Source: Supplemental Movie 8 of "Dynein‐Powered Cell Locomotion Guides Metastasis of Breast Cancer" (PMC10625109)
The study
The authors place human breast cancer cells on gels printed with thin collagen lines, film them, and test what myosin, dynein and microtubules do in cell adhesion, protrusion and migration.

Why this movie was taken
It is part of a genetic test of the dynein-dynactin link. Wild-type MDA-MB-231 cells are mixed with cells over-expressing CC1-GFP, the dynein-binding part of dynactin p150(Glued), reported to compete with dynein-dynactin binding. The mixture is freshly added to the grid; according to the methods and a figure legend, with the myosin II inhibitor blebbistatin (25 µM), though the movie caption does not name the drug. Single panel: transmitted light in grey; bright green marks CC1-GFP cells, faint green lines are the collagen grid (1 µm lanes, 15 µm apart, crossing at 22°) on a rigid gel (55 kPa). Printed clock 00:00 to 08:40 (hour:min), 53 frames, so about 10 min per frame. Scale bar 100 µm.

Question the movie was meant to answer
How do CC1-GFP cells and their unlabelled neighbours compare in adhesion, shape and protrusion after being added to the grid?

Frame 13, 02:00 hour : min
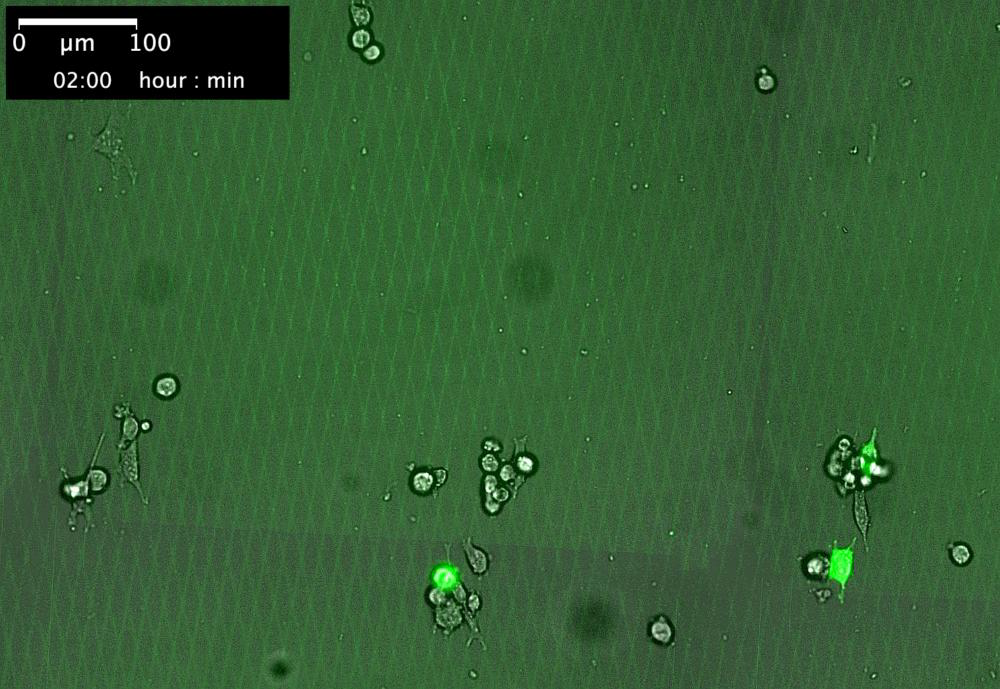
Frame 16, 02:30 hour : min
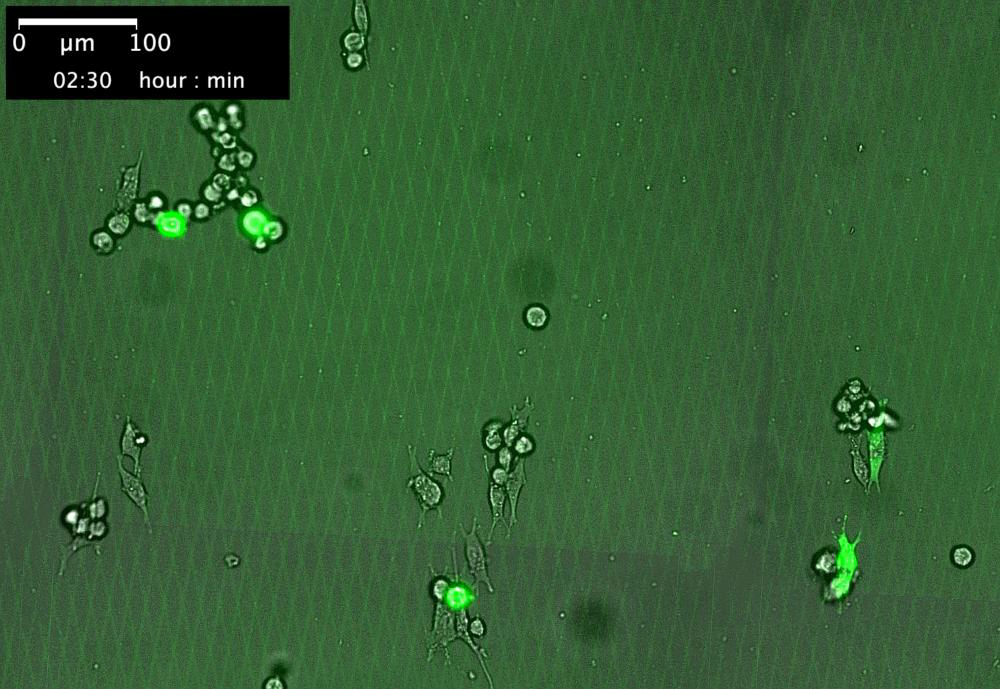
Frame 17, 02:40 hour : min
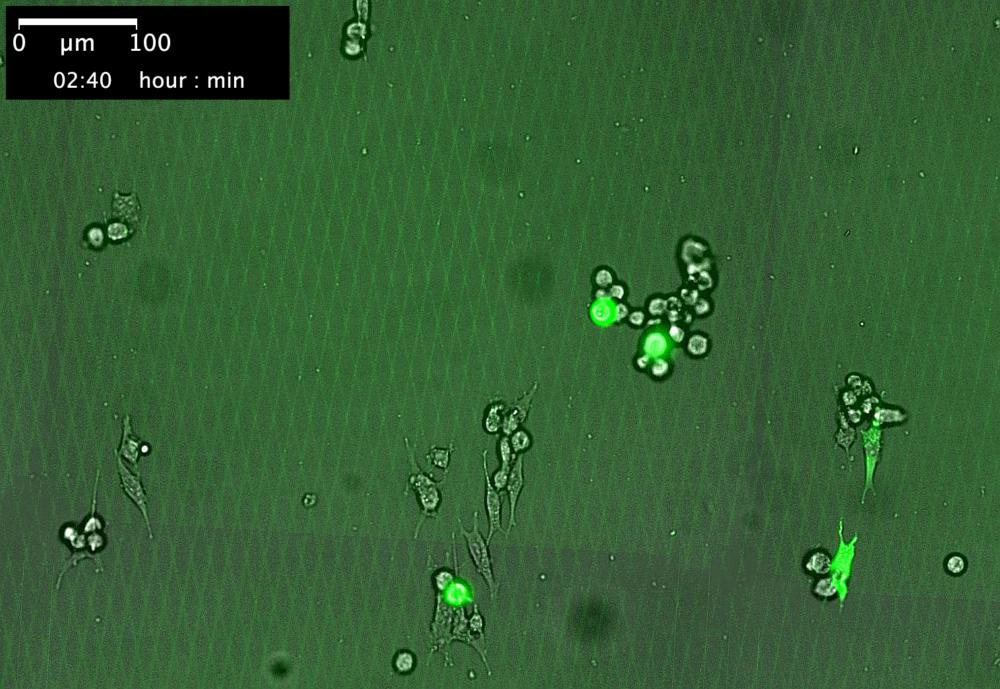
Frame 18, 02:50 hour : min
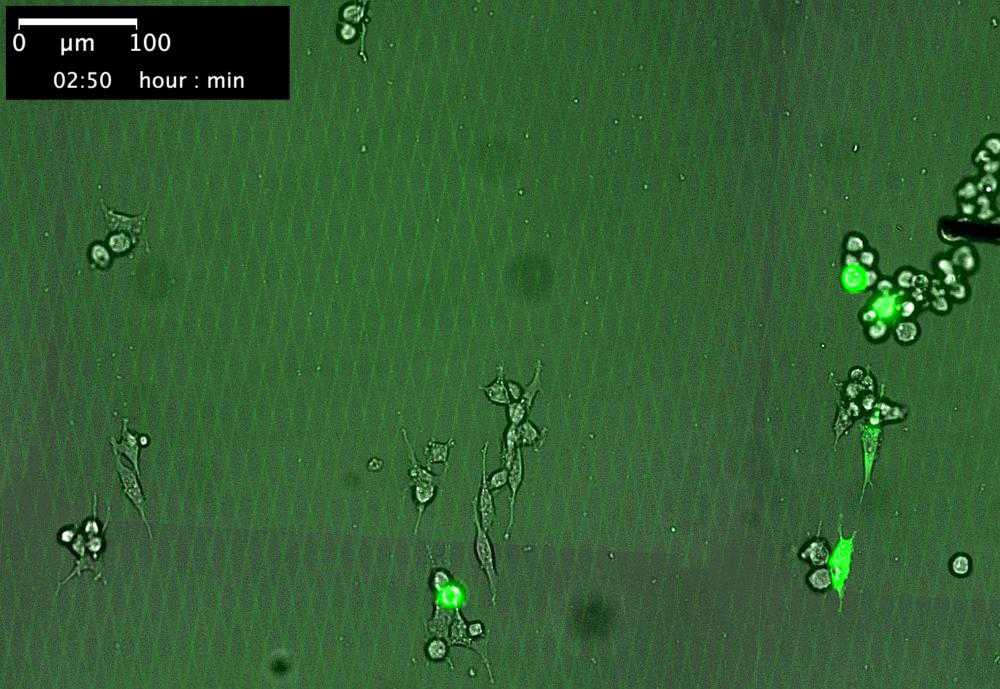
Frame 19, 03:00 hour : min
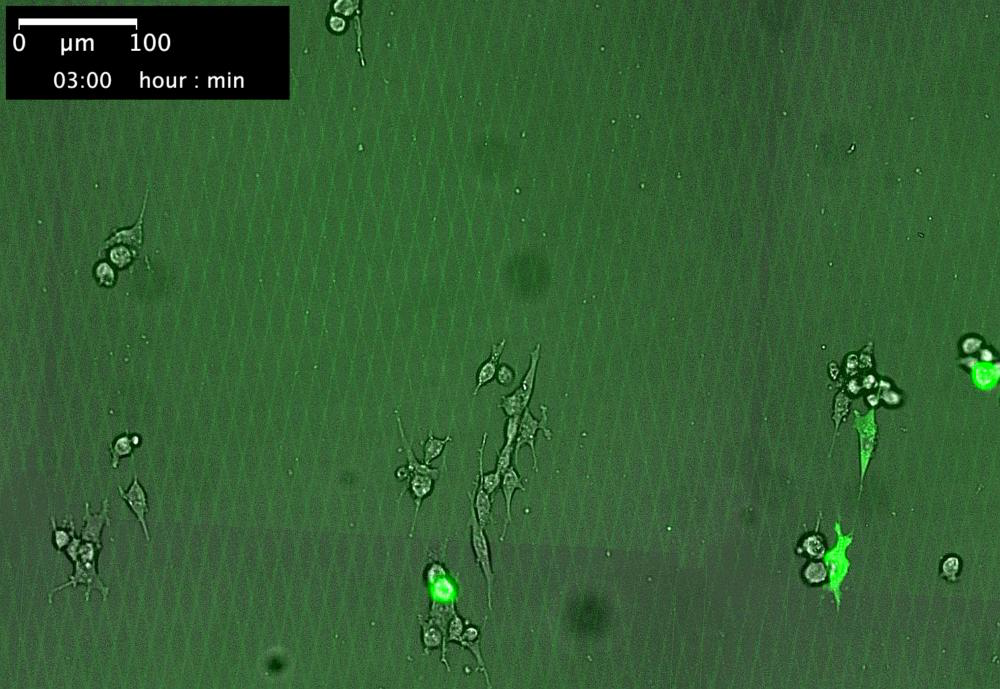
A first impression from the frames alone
A wild-type cell stays put but round for about 7.5 h, so holding the substrate and spreading come apart. Seen: a single round wild-type cell reaches this spot by 01:10. It keeps the same place relative to the grid, within roughly 10 µm, to 08:40. Over the same period rafts move hundreds of µm in 10 min. It never flattens or forms a lasting process; its rim is only slightly irregular around 06:40-06:50. The notes do not follow it. Inference: it is tethered but does not convert that tether into spreading, although it is wild type. It has no spread neighbour for most of the movie, whereas nearly all cells that spread were in or beside a group. It is also an internal warning that roundness, as in the lower-right CC1-GFP cell, need not come from CC1. It could instead be dead, or sit on a bare or defective patch.

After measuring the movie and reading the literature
One unlabelled cell holds on but stays round
One non-glowing cancer cell sat within about 9 micrometres of the same spot for 7.5 hours, rocking and briefly pushing out small bumps but never flattening; ordinary cell-to-cell variation or poor health explains this single case best, and the cause was not tested.

What cannot be tested comes first: there is no viability dye, adhesion marker or controlled flow, and only one cell was followed. The cause of its roundness is therefore open.

The observation itself holds. An unlabelled round cell appears near the right edge at 01:10 and is in 46 of 46 frames to 08:40. Corrected for drift, and leaving out one badly registered frame, it stays within 8.5 um of its median position. In frames 1-12 only 7 of 47 other single-round detections had any round object near the same spot ten minutes later; in frames 27-53 it was 16 of 22, so the contrast fades. It never flattens.

Two details change the picture. It rocks by about 4 um between frames while static specks move 0-1 px. Its displacement grows slowly, from 24 to 52 um2 over 10 to 320 min, so it is caged with some drift. And small processes or blebs come and go at about 02:00, 03:00, 05:50, 06:40-06:50 and after. A rigid dead cell is unlikely; a sick or slowly dying one is not excluded.

The idea that it lacks a spread neighbour is weakly supported. One cell landing alone appears to have flattened within about 20 min, but that is one counter-example, and another round cell apparently spread only after a spread cell came near. The printed lattice runs under the focal cell, at slightly below-median contrast. Its green signal matches other unlabelled cells, but the paper speaks of GFP-low as well as negative cells, so 'wild type' is inferred.

The warning about roundness has some force. At least 6 other unlabelled round cells are present at 08:40 by eye, most touching others. The published panel made from this frame contains the focal cell without comment. In the paper's size plot the CC1 group includes points about 15-20 um long, whereas 0 of 63 wild-type points look round. If round wild-type cells were left out, the length difference would be overstated; that is an inference from a plot with overlapping dots, and long wild-type cells remain a clear contrast. The S4 legend also swaps Movies 7 and 8 relative to their captions.

Attached cells that never engage, and easier spreading on contact, are in print for other cells (PMC6369430). 0 of 3 other movies gave an isolated match, with weak detection. I read this as one case of known variation or ill health. A decisive test is sparse wild-type seeding with a live-dead dye, labelled collagen and gentle flow, scoring time to spread against neighbour distance.

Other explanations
1. Needs a spread neighbour (about 12%). For: nearest other textured object was at least 73 um away at the frames sampled through frame 40; a round cell at (394,252) stayed unspread in frames 29-34 and it, or a cell like it, began to elongate about 60 px away at frames 35-37, after a spread cell had come close; contact helps spreading in other cells. Against: 1 isolated counter-example, a cell round at 00:20-00:30 and flat by 00:40 at the upper left with no neighbour in its crop, though between those frames its identity is inferred and part of the area lies under the time stamp. Arrival of a round, unspread neighbour about 22 um away at frames 48-53 did not change the focal cell, which does not test a spread one. Spreading of all isolated arrivals was not scored.
2. Dead, dying or damaged (about 30%, the second half of the main reading). Against: no fragmentation or shrinkage; the paper reports <=1% caspase-positive cells at 48 h in blebbistatin, but in wild-type cells only, and caspase is not general viability.
3. Bare or defective patch (about 8%). Lattice visible, contrast 10.5 against a field median of 12.3, 24th percentile, so slightly weak; nearby patches 8.4-10.4. Label is not ligand activity.
4. Not adherent, only resting where flow is weak (about 10%). Rocking and common late place-holding fit; 46 frames of stay through the early drift argue against. The (394,252) cell rocked by a similar 5.3 px per step and was then apparently displaced, so holding place does not prove a stable bond.
5. CC1-low cell rather than wild type (about 10%, overlaps all). Green excess 2.3 (-3.7 to 6.1) matches other unlabelled round cells; bright cells 59-113. The paper speaks of 'CC1-GFP-low or -negative' cells.
6. Mitotic arrest (<5%, overlaps 2): no persistent metaphase plate seen, at low resolution.

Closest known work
Nearest, opened: PMC6369430. Near-spherical attached cells are counted until spreading starts; near 100% eventually spread apart from mortality; in starved cells 'a large fraction of cells do not engage at all'; cells in contact 'spread much more readily'. Same: attachment before spreading, non-engaging cells, help from contact. Differs: 3T3 and endothelial cells, fibronectin, no collagen lanes, no stated blebbistatin. What is left as new is only one example in MDA-MB-231 on collagen lanes, with small transient protrusions over 7.5 h.
PMC6310885 (opened at passages): spreading with blebbistatin and microtubule drugs; myosin II inhibitors do not speed spreading; no persistent non-spreader in the passages read.
PMC6853323 (opened at passages): about 10% round MDA-MB-231 cells in stiffer collagen gels; 3D, a loose parallel.
PMC4707518 (abstract only): low-adherent MDA-MB-231 subpopulations.
PMC2711623 (abstract only): long-range neighbour influence on spreading on strain-stiffening gels.

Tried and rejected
Grid drift, duplicate frames and speck jitter as the source of the movement: too small. First phase-correlation drift estimate was unsafe on a periodic grid; replaced by masked correlation. Frame 34 dropped. Halo segmentation breaks when a protrusion interrupts the ring (186-264 px at frames 13, 19, 35, 36, 41, 42), so those areas are not shrinkage. A left-hand cell (frames 47-53) first taken as an isolated spreader arrives already spread from a group in frames 42-46, so it is not used. Round-cell tracking in Movies 3 and 7 was poor.
Measurements against my reading: MSD still rises to 52 um2 at 320 min and y steps are only weakly anticorrelated; 16 of 22 late round detections also keep their place; lane contrast is below median; the (394,252) cell spread, if it is the same cell, only after a spread neighbour came near.

